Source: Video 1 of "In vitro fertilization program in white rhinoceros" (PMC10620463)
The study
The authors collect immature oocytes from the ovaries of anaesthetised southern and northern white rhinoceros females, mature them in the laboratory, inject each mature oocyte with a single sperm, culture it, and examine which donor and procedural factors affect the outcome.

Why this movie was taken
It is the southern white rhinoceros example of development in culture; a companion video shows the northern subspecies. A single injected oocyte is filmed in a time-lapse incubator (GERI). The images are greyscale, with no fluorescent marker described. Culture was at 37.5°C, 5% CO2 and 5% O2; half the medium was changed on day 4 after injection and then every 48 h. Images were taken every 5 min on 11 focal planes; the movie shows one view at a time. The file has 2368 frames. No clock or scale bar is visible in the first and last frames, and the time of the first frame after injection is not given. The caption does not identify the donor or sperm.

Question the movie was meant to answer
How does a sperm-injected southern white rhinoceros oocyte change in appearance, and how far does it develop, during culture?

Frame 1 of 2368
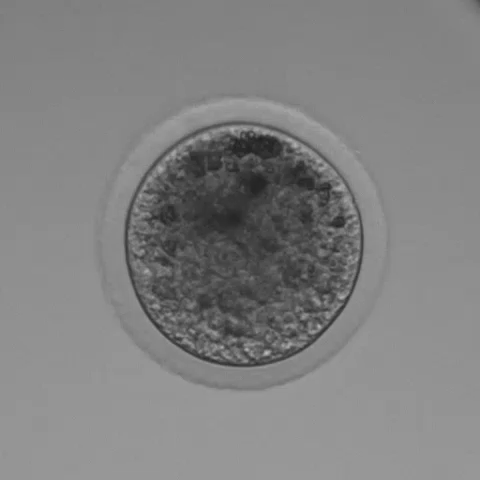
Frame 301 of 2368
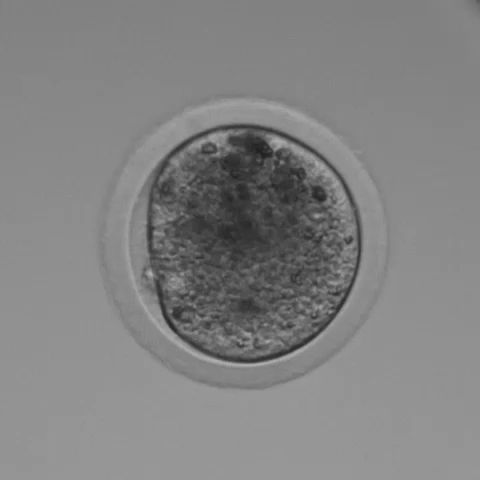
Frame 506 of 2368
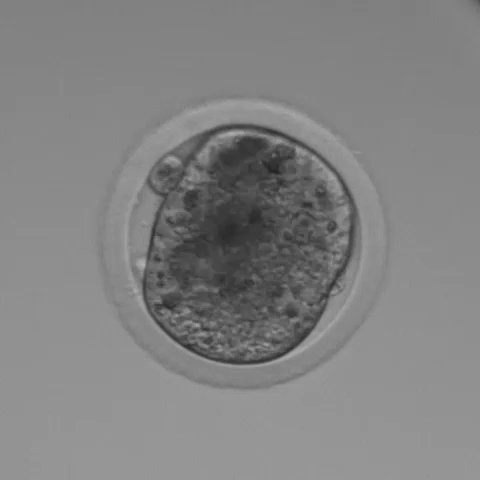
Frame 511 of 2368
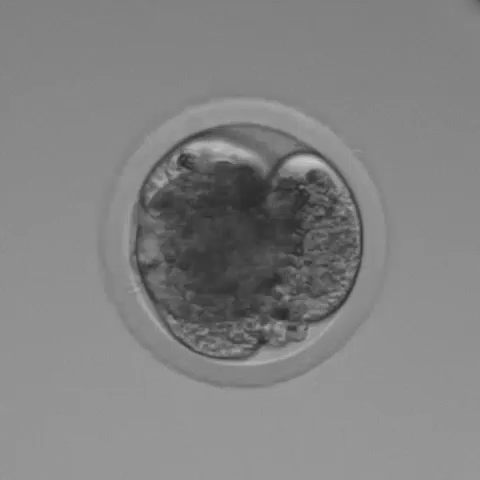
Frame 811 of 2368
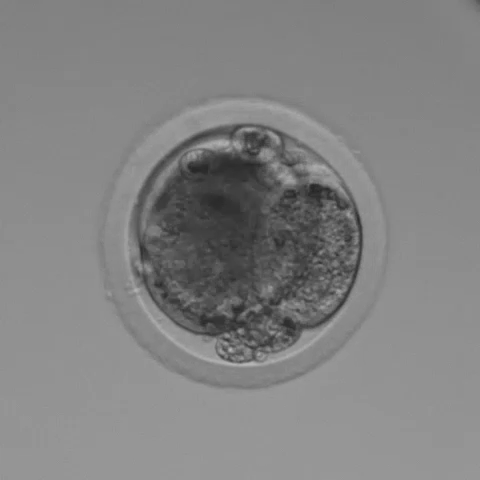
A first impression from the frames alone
Handling disturbances may supply the missing clock: one file frame may equal about 5 min, so the film may span about 8.2 days. The real time base is unknown. If every file frame stands for one 5-min acquisition (each distinct image held for about five frames, so about 25 min apart), 2368 frames are about 197 h. If frame 1 is also near injection, medium changes on day 4, 6 and 8 should fall near frames 1152, 1728 and 2304. Optical or positional changes lie close to these: zona and cell edges look different between 1149 and 1176; egg and zona are displaced together just before 1716, and the field corner seems different by 1757; the view is different again by 2298, although a plane change is already noted near 2185. Derived times are plausible for an equid-like embryo: first furrowing about 26-28 h, compaction by about 138 h, zona stretching about 167 h. The match could be coincidence, but it would make the whole record quantitative.

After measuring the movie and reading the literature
Dish-handling marks give the rhino film a clock
In two rhinoceros embryo films the embryo blurs briefly and settles in a new place at the frames where day-4 and day-6 medium changes should fall, though not at day 8, so each video frame is very probably 5 minutes and the southern film lasts about 8.2 days.

The test that fails comes first: the protocol implies a third medium change near frame 2304, and neither film shows a clear mark there. Blur as strong as the first mark, implanted into that stretch, was detected every time (12 of 12 and 10 of 10), so low sensitivity is not the reason. Timestamps and a culture log, which would settle the question, are not available.

The first two predicted marks are there. Scanning the southern film for an image blurrier than both its neighbours and followed by a lasting shift of the zona gives exactly two hits at z<-4: frames 1153 and 1729. Blur alone would not do: an ordinary focal-plane change at 329 is as deep as 1729, but leaves the zona where it was. Frame 1713, the displacement the reader noticed, is a separate transient bump.

The northern film has the same two marks, at 1156 and 1731. The first is strong. The second has the strongest rim change before frame 1830, a particle that blurs, and a lasting shift, but it fails the strict detector because focus stays altered afterwards. The largest early shift in that film, at 1606, matches no scheduled change. Counting every lasting shift before frame 1830 in both films, four of five are at predicted frames.

The Methods give imaging every 5 min and half-medium changes on day 4 and every 48 h after. The marks are 576 and 575 frames apart, which over 48 h is 5.0 min per frame, the stated interval. The first lies at twice that spacing from frame 1, as expected if filming began near injection. The films would then last about 197 and 206 h, in keeping with freezing from day 7. That the medium changes caused the marks is inference, and the two films may share one run.

The reader's five-frame holds are not supported, though compression noise prevents certainty.

With this clock the first furrow is at about 26 h in both embryos. In the southern one it largely regresses, and a lasting two-cell form follows at about 42 h. The zona expands steadily from about 170-180 h. The reader's stretching at 167 h is the start of intermittent swelling. These times are earlier than the day 9-12 blastulation in the nearest paper, PMC6031672, which is also the main biological reason for doubt. The source gives the interval and schedule but, in the text and figures I examined (Figs 2, 3, 4), no film clock or stage times. This is a useful calibration of two films, not new biology.

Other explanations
1) Automatic refocus or another 48-h routine: gives blur; the lasting sideways shift of zona and particles argues against it, and the missing third mark counts against it too. Clock mostly intact. About 8%.
2) Other handling (inspection, bumps): NWR 1606 and SWR 1713 show that such events happen. As the cause of the matching marks, about 6%.
3) Coincidence: many focal-plane changes occur, but 4 of the 5 lasting steps before frame 1830 are at predicted frames. About 3%.
4) Slower clock (~7 min per frame), suiting the 2018 report of compaction at day 7-9 and blastulation at day 9-12: makes the spacing ~67 h, against the 48-h protocol and the 5-min interval. About 3%; the mismatch with those dates is real evidence against my reading.
5) Both films from one run: not excluded; they would then be one schedule, not two tests.
6) Five-frame holds with 25 min per image: no supporting phase structure; same total duration.
7) 5 min per held image, 39.5 h in all: blastocyst before day 2, against published rhino timing. Rejected.

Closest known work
Nearest: PMC6031672 (passages opened; Nat Commun 2018): same species, similar culture, half-changes on days 4, 6, 8, 10, 12; two-cell at 48 h, eight-cell on day 5-6, compaction at day 7-9, blastulation at day 9-12. Differs: static stage checks, no film clock in the passages read.
PMC13244186 (passages opened): horse ICSI embryos by time-lapse, 75% medium change on day 4, blastocysts at day 7-10; a known instrument clock, none recovered from handling marks in the passages read.
Searches 17, 18, 22, 23, 27 and 28 returned no rhinoceros time-lapse timing paper other than the source and no use of medium-change marks as a clock; they cover titles and abstracts of openly licensed papers only.
Left as new: frame-to-hour calibration of these two published films and the approximate stage times it gives.

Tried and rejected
Background brightness alone: drift and plane changes dominate. Whole-embryo centroid: confounded by movement and size changes after ~1950. Right-hand particle in Video 2: track lost after 1606 (score ~0.65), so not used later. Fixed particle box: no dip at 1156. One-sided sharpness ranking in Video 2: 1731 is not among the top dips, and 1966 (-5.1) nearly equals 1156 (-5.3). The ~10-frame sharpness rhythm is probably video compression, not a clock. My first value of ~321 for the NWR first furrow is corrected to 311-316.

